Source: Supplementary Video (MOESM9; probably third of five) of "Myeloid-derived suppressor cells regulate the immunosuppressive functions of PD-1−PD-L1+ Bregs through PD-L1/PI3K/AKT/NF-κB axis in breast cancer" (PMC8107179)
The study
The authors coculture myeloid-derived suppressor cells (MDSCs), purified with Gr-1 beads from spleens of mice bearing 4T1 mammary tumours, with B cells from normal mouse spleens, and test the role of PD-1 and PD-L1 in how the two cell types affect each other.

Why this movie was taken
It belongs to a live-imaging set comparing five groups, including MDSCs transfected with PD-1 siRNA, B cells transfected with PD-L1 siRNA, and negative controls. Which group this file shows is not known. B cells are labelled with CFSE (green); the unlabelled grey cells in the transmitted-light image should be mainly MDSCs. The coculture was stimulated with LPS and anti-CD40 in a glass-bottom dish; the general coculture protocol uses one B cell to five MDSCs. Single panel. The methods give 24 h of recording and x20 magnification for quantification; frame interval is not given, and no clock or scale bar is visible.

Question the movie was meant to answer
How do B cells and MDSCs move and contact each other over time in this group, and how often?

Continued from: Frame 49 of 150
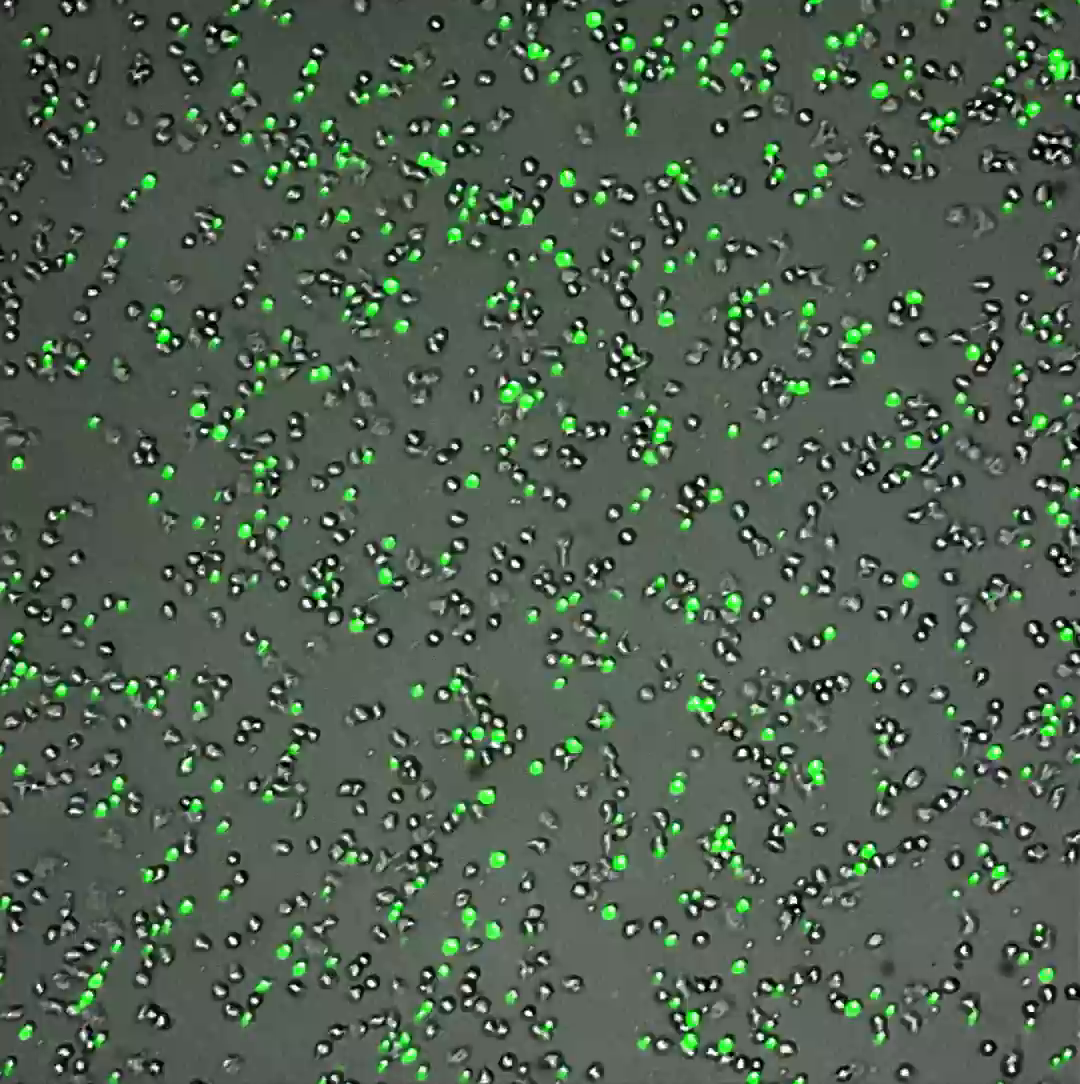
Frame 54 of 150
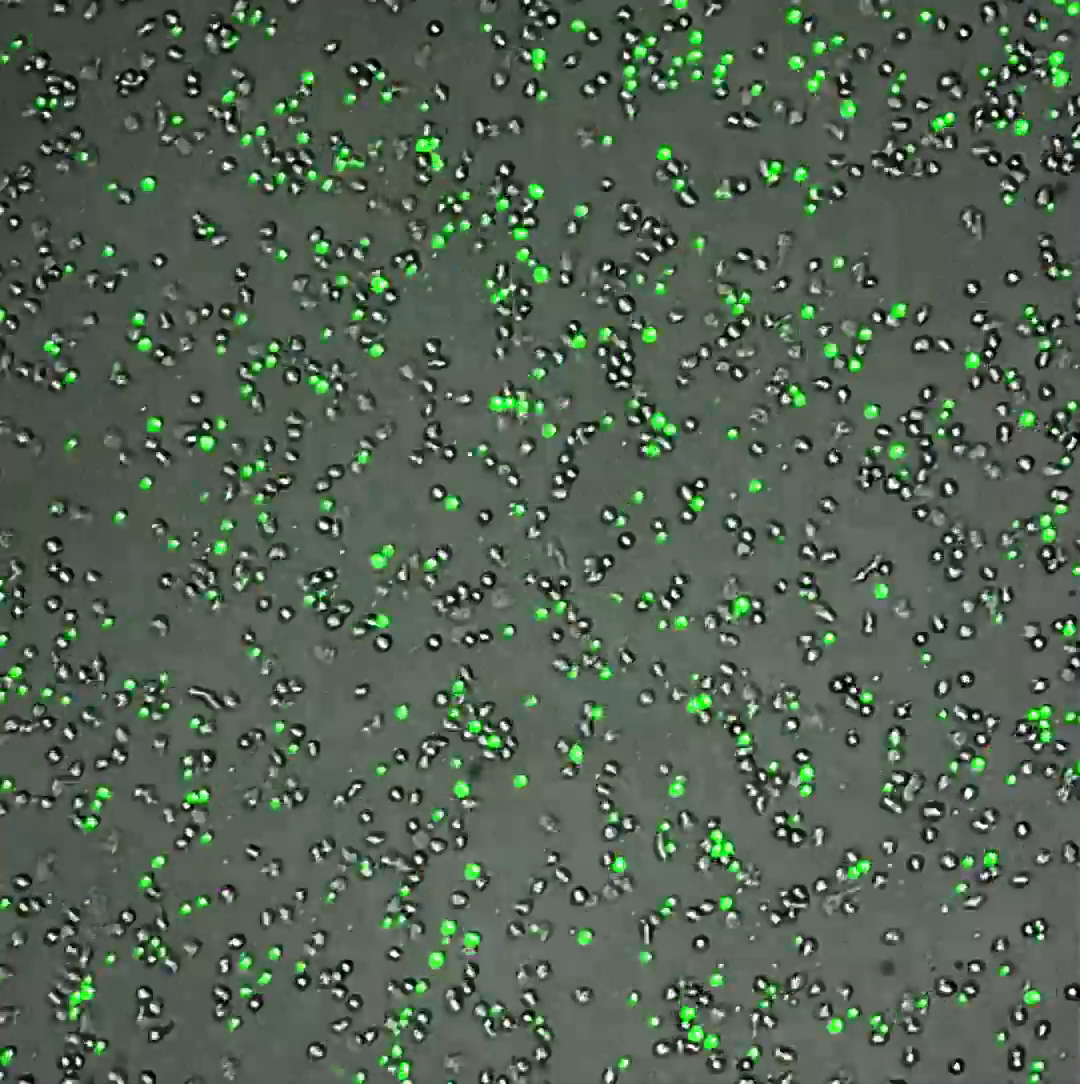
Cell contacts are now behaving as pliable bonds, with partners shifting around one another without letting go. The four B cells caught just above the centre spread from a clump back into a row beside unlabelled cells. Holding on through a second displacement strengthens the case for adhesion, but my earlier "tighter clump" was only a passing arrangement. The lower right-centre cluster also persists.

Mixed contact can survive transport too: just left of centre, a B cell and its unlabelled neighbour, probably an MDSC, drift left and downward together while the B cell swings beneath its partner and ends closer to it. Farther left, two separated B cells probably become a touching pair, the lower one shifting upward against the drift, which suggests crawling or a push. Both were present before, so this is not division.

Unlabelled cells also pack together above and right of the centre, so myeloid cells may be engaging each other as well as B cells.

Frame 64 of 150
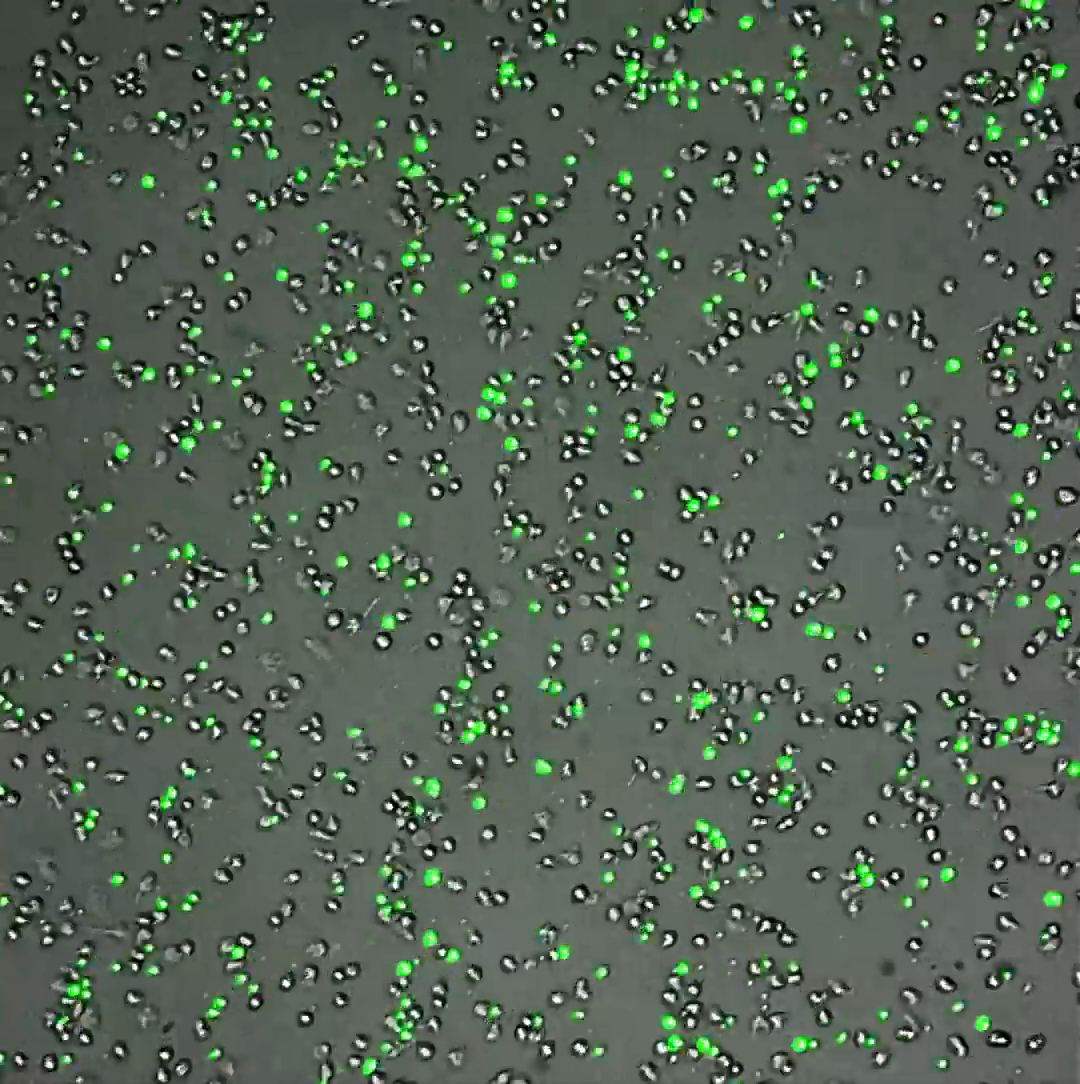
Clusters keep remodelling as the drift pulls on them: some gather and others loosen, so their bonds differ in strength. The group of about four B cells above the centre pulls back into a clump, then opens into a looser group in which some members no longer touch. They stay neighbours, but this weakens my case for firm adhesion. Left of it, a loose string of small CFSE-positive cells draws into one tight body, probably by aggregation. It was assembled from separate cells, so it is not division.

Contact with probable MDSCs is reversible too. The B cell just left of centre that I saw travel with an unlabelled partner now ends alone, so that bond was probably transient. Toward the right edge, a B-cell group shifts and rearranges but remains together.

The isolated upper-left B cell and two round unlabelled cells left of centre still hold position, showing that anchorage is cell-specific. These contacts do not reveal whether PD-1/PD-L1 is engaged.

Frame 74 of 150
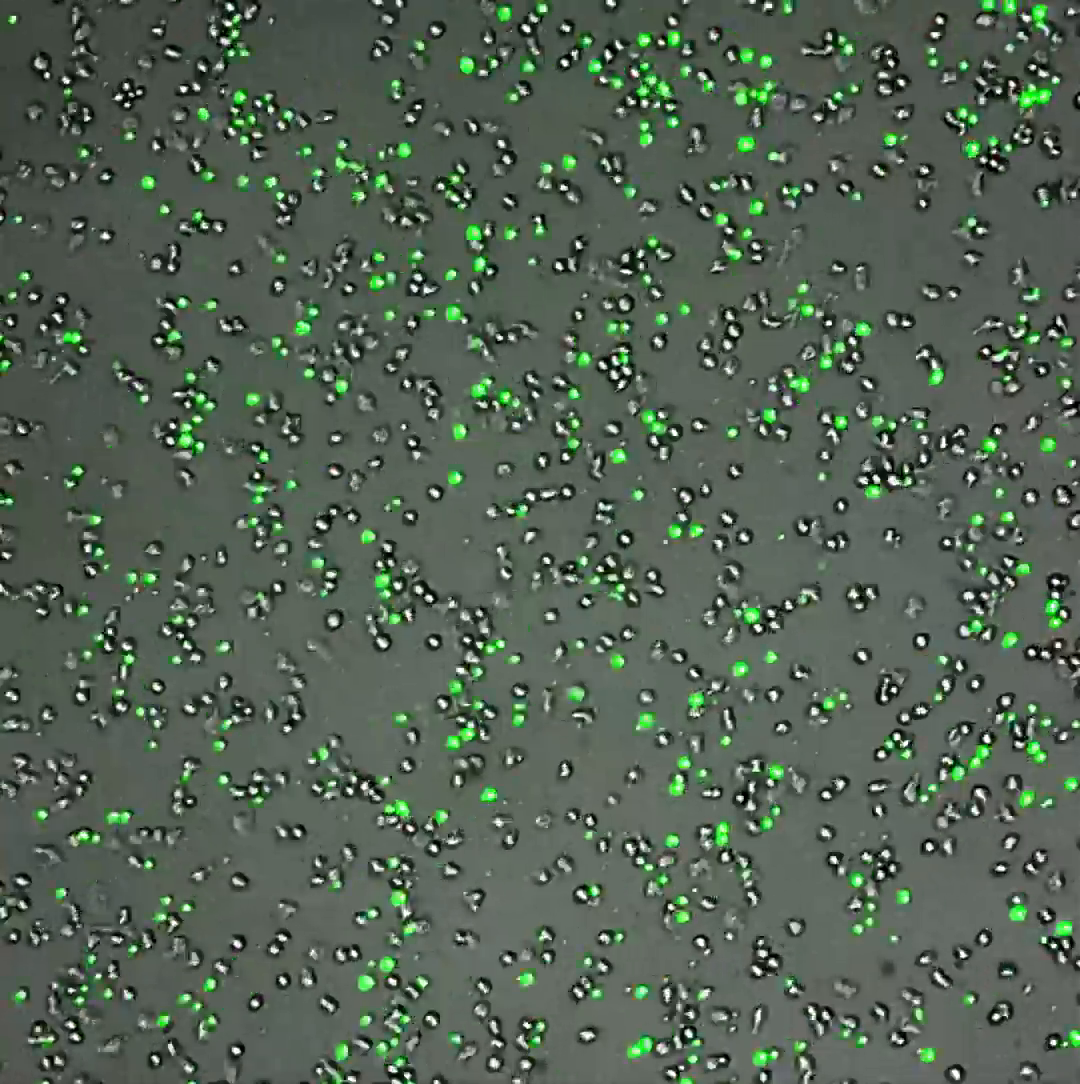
Cell contact is proving conditional: under the continuing leftward, downward drift of B cells, some groups hold while others fall apart. A compact pack of round unlabelled cells above and right of the centre, probably MDSCs, has grown around a core of about three cells that was already there in the first frame. It now counts about half a dozen cells and keeps a B cell at its upper edge. Because unlabelled cells barely share the drift, the pack's survival may reflect anchorage to the dish as much as cohesion; its growth still suggests that myeloid cells arrive and stay. Just below it, spread B cells gather into a tight knot, then separate again. The touching B-cell pair in the lower right-centre parts and keeps separating, while the B-cell group near the right edge opens into a string and a separate pair. I described that group as staying together; its cohesion was only temporary.

The upper-left B cell and two round unlabelled cells left of centre still hold fast, so attachment to the dish is outlasting many cell-cell bonds. Capture without lasting retention would raise the number of encounters while leaving each one brief. No B-cell division is convincing.

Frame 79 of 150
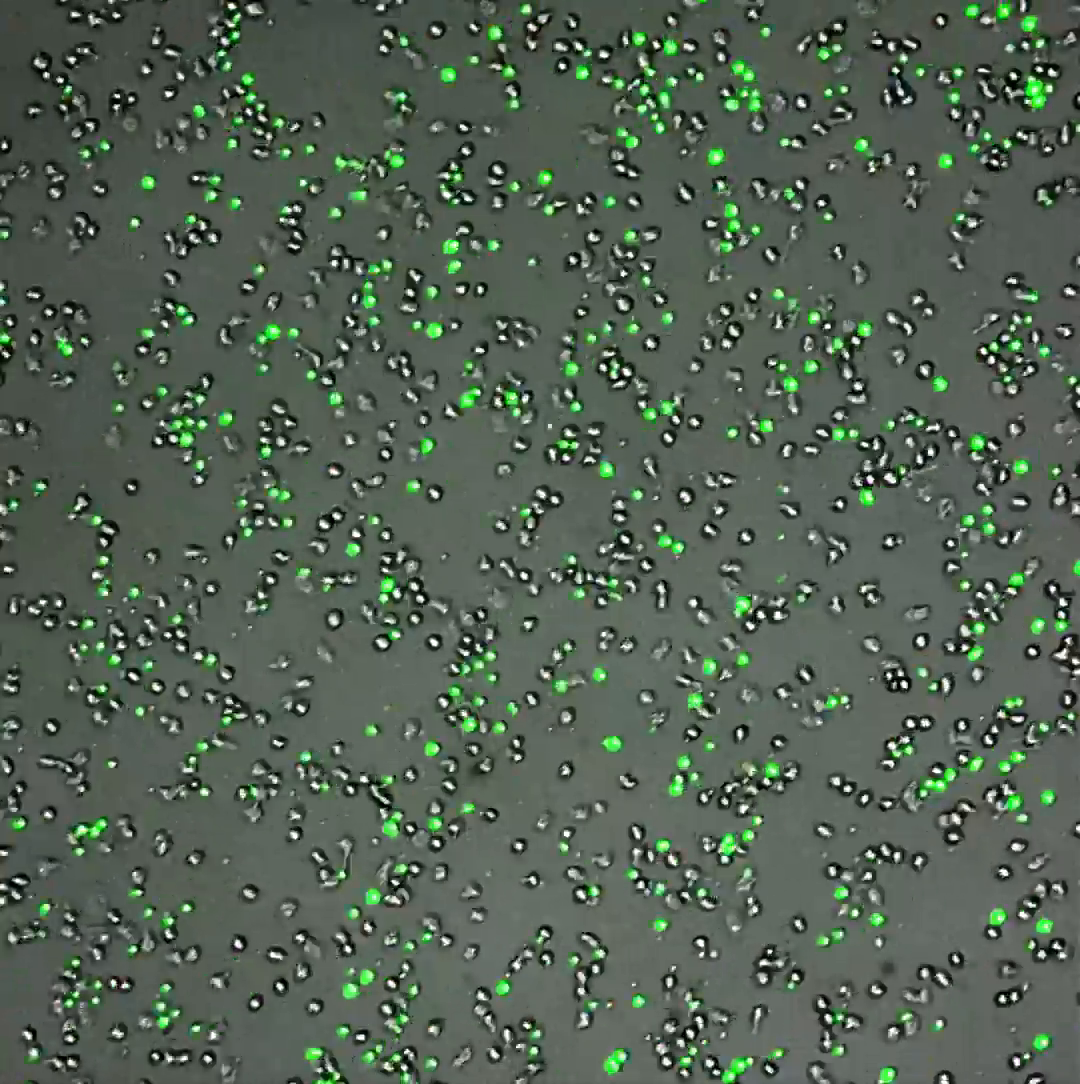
Different groups keep giving different outcomes as the drift pulls on B cells but hardly on probable MDSCs. The compact pack of unlabelled cells above and right of the centre holds its place through another displacement. Since most unlabelled cells are not carried by the drift, this shows durable association and probably anchorage to the dish, rather than bonds that resist being pulled apart. CFSE signal that lay at the pack's edge now lies among its cells, so a B cell is probably retained there. By contrast, a string of unlabelled cells near the centre folds into a shorter, looser group, so myeloid contacts also rearrange.

B cells vary too. A pair right of centre moves left and downward past its unlabelled neighbours, turning but staying together. In the upper left-centre, a column of B cells gathers into a broader clump with unlabelled cells. Just left of centre, a B cell travels about three body lengths and ends beside an unlabelled cell that has not moved, a new but possibly chance encounter.

The rearrangement comes in one step, so neither crawling nor contact duration can be resolved, and no division is convincing.

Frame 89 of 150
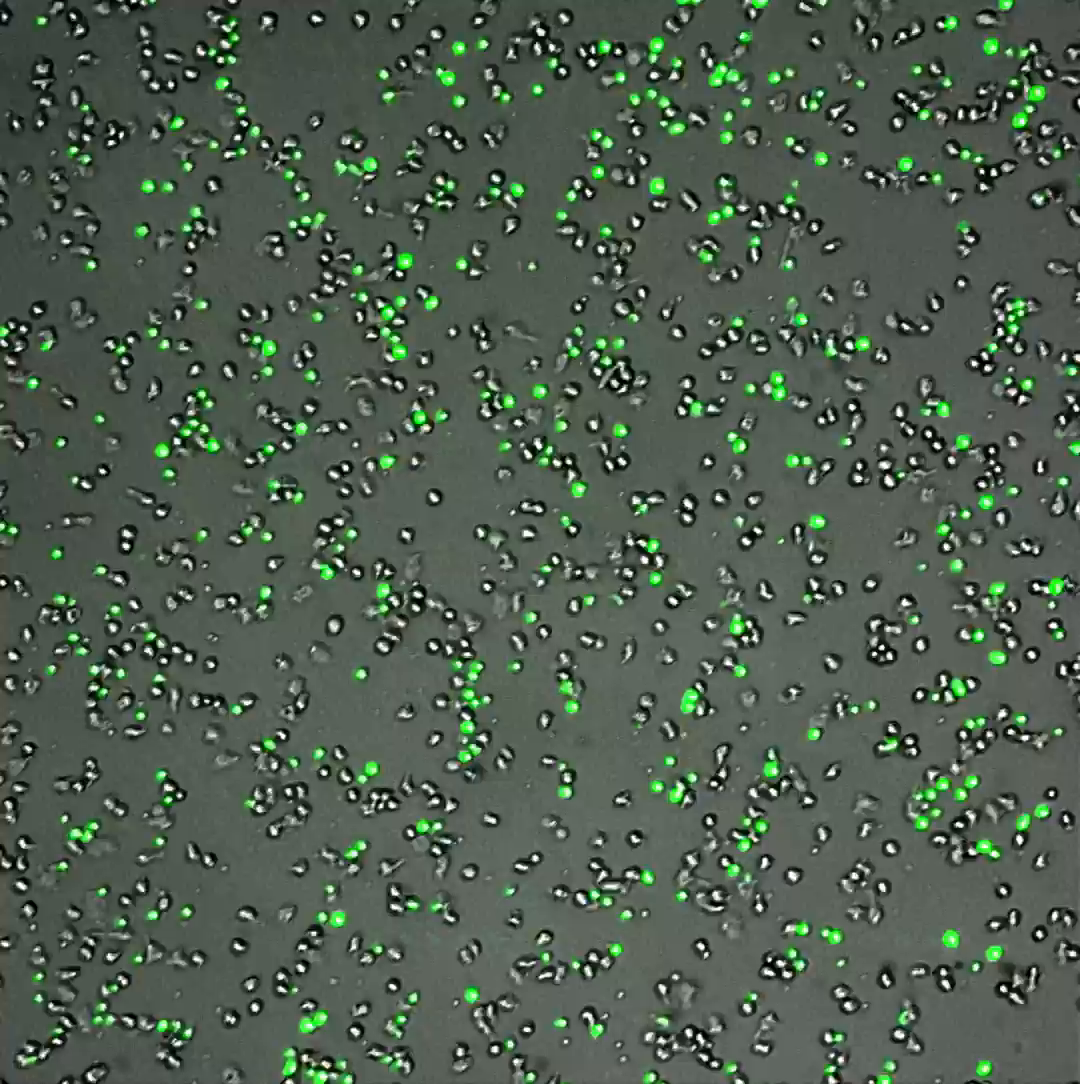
Probable MDSCs move as a group here, against the direction in which B cells drift. A compact group of about four unlabelled cells in the right lower-centre stays packed through two displacements and climbs by about a body length and a half. A passive cell would be carried the other way, so this suggests collective crawling or a pull from a motile member; neutrophils crawling against flow are known on inflamed endothelium (PMC10503216). In a second, looser pack of unlabelled cells farther right, above the centre line, a B cell at the lower edge is carried off left and downward and ends beside another unlabelled cell, so it changes myeloid partners instead of becoming free.

B-B contacts go both ways. Below and right of centre, one B cell reaches a nearly stationary one and they remain joined through the next displacement, so this doublet is aggregation, not division. The pair right of centre that I described as turning but staying together now parts. The diagonal B-cell string near the right edge gathers beside spread unlabelled cells, then loosens into a ring-like group.

The upper-left B cell remains anchored.

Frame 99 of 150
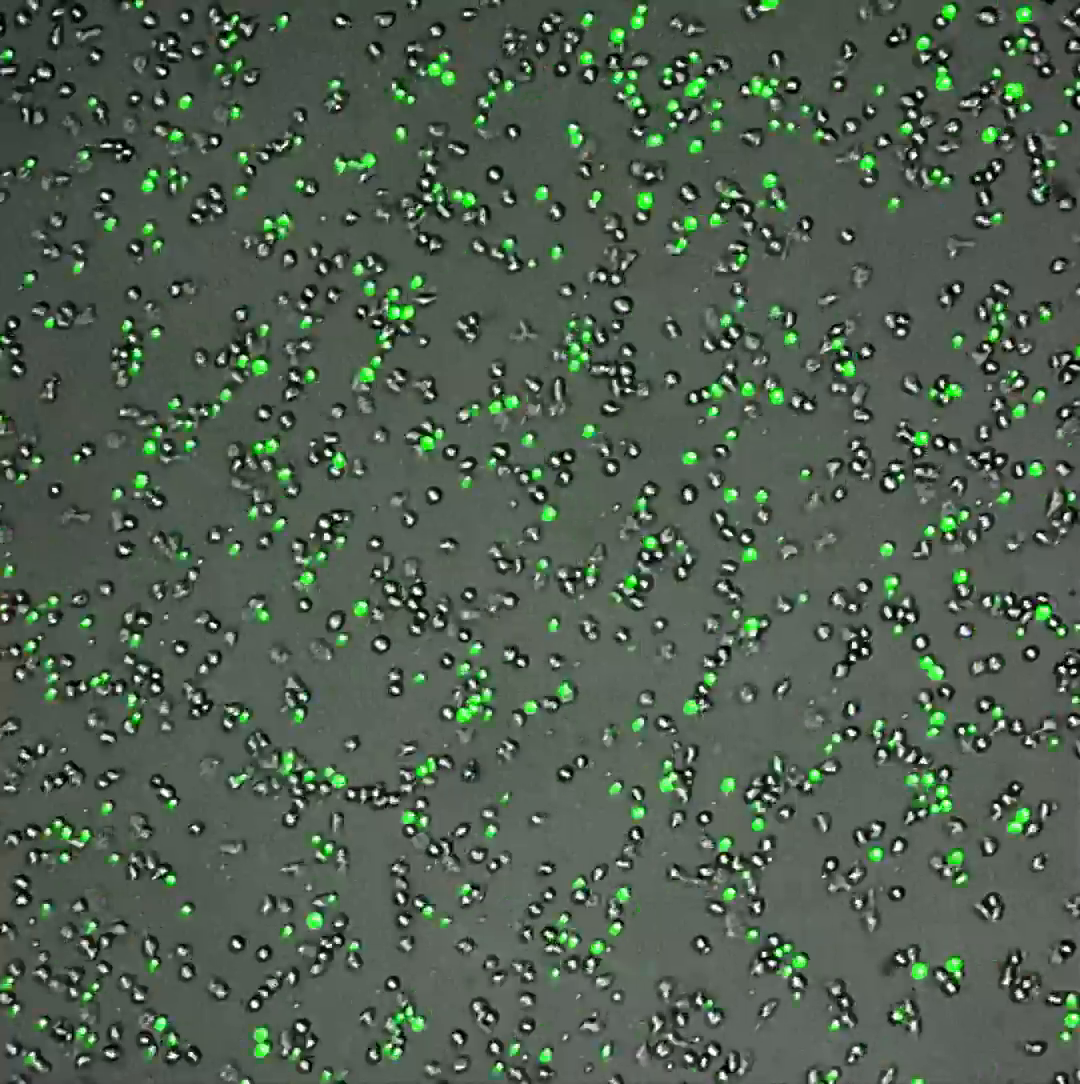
Contact is mostly being gained in this interval, as drifting B cells gather on slower or anchored neighbours. The ring-like B-cell group toward the lower right edge closes into a tight clump and stays together through a second displacement, while a column of B cells left of and below centre folds into a broader cluster. Above it and nearer the right edge, two separate B cells meet and then travel left and downward as a pair, so they are probably adherent rather than merely passing; aggregation, not division, made this doublet.

B cells also reach probable MDSCs. Two large B cells near the lower right begin well separated from other cells, drift in parallel and end flanked by unlabelled cells, though retention is untested.

The compact myeloid group in the right lower-centre climbs a little further and then levels off, shifting left and becoming less square as its members rearrange. Over the last several displacements it has risen by roughly three body lengths while B cells around it moved downward, which strengthens the case for active group movement. The upper-left B cell still holds its place, now touched by another B cell.

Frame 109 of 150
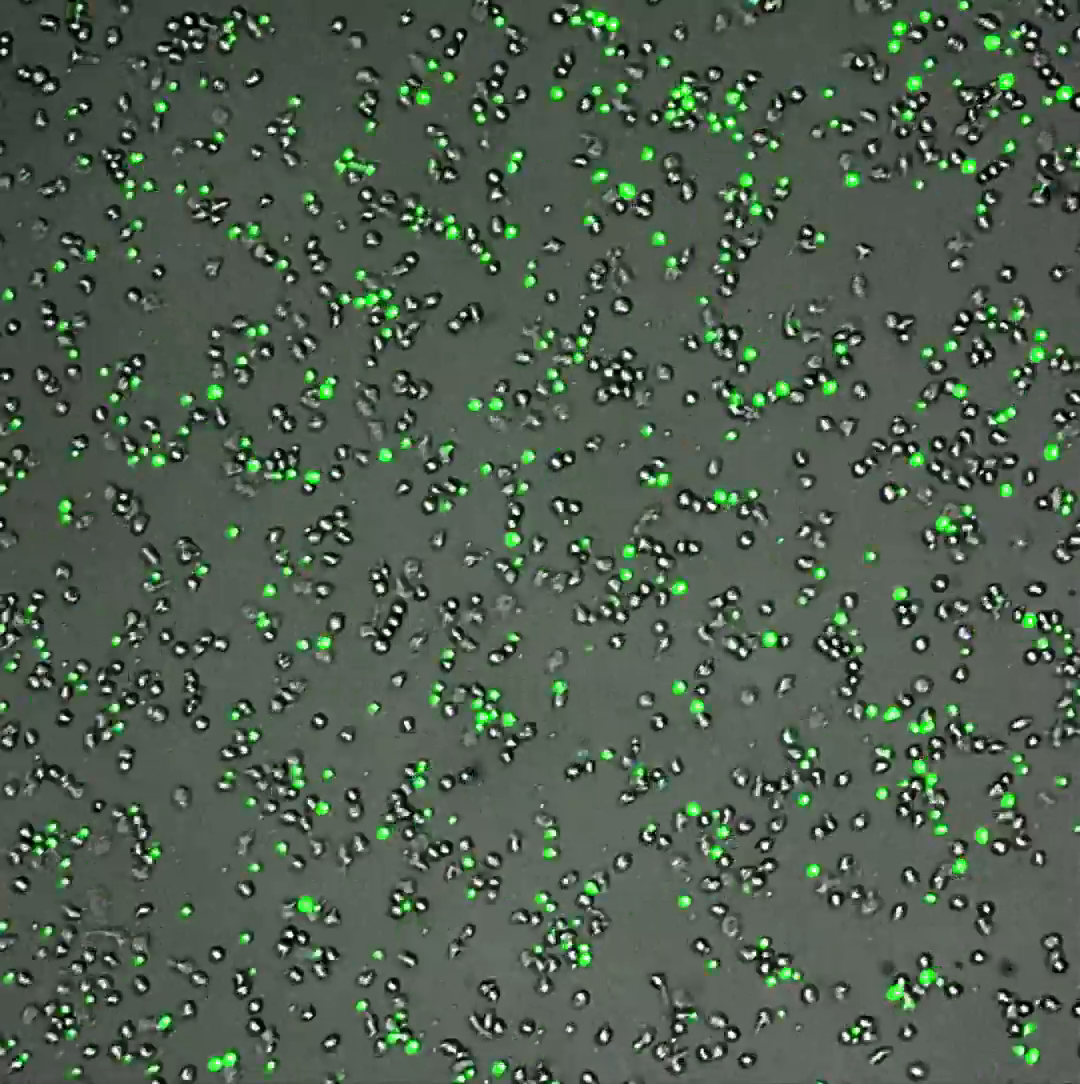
Anchorage fails for one long-held B cell while a myeloid pack grows. The B cell near the upper left, fixed almost in place since the first frame, is gone by the middle of this interval; smaller B cells now lie at or near its spot, having arrived on the drift. Its attachment was therefore durable but reversible, and it was lost soon after another B cell had come to touch it. Above and right of the centre, a B-cell column loosens into scattered cells beside the round unlabelled pack, which tightens and reaches about eight or nine cells. The contrast need not mean stronger myeloid bonds, because the drift carries B cells and hardly moves unlabelled ones.

B-MDSC contact can also outlast transport. The two large B cells near the lower right, whose retention was untested, travel left and downward, close on each other and stay beside unlabelled cells. A B-cell pair near the bottom left edge swings from stacked to side by side without parting, again suggesting a pliable bond. The tight B-cell clump toward the lower right edge, however, opens around unlabelled cells, so its earlier cohesion was temporary.

A large B cell in the upper centre moves left but slightly upward, so paths are not uniform. No division is convincing.

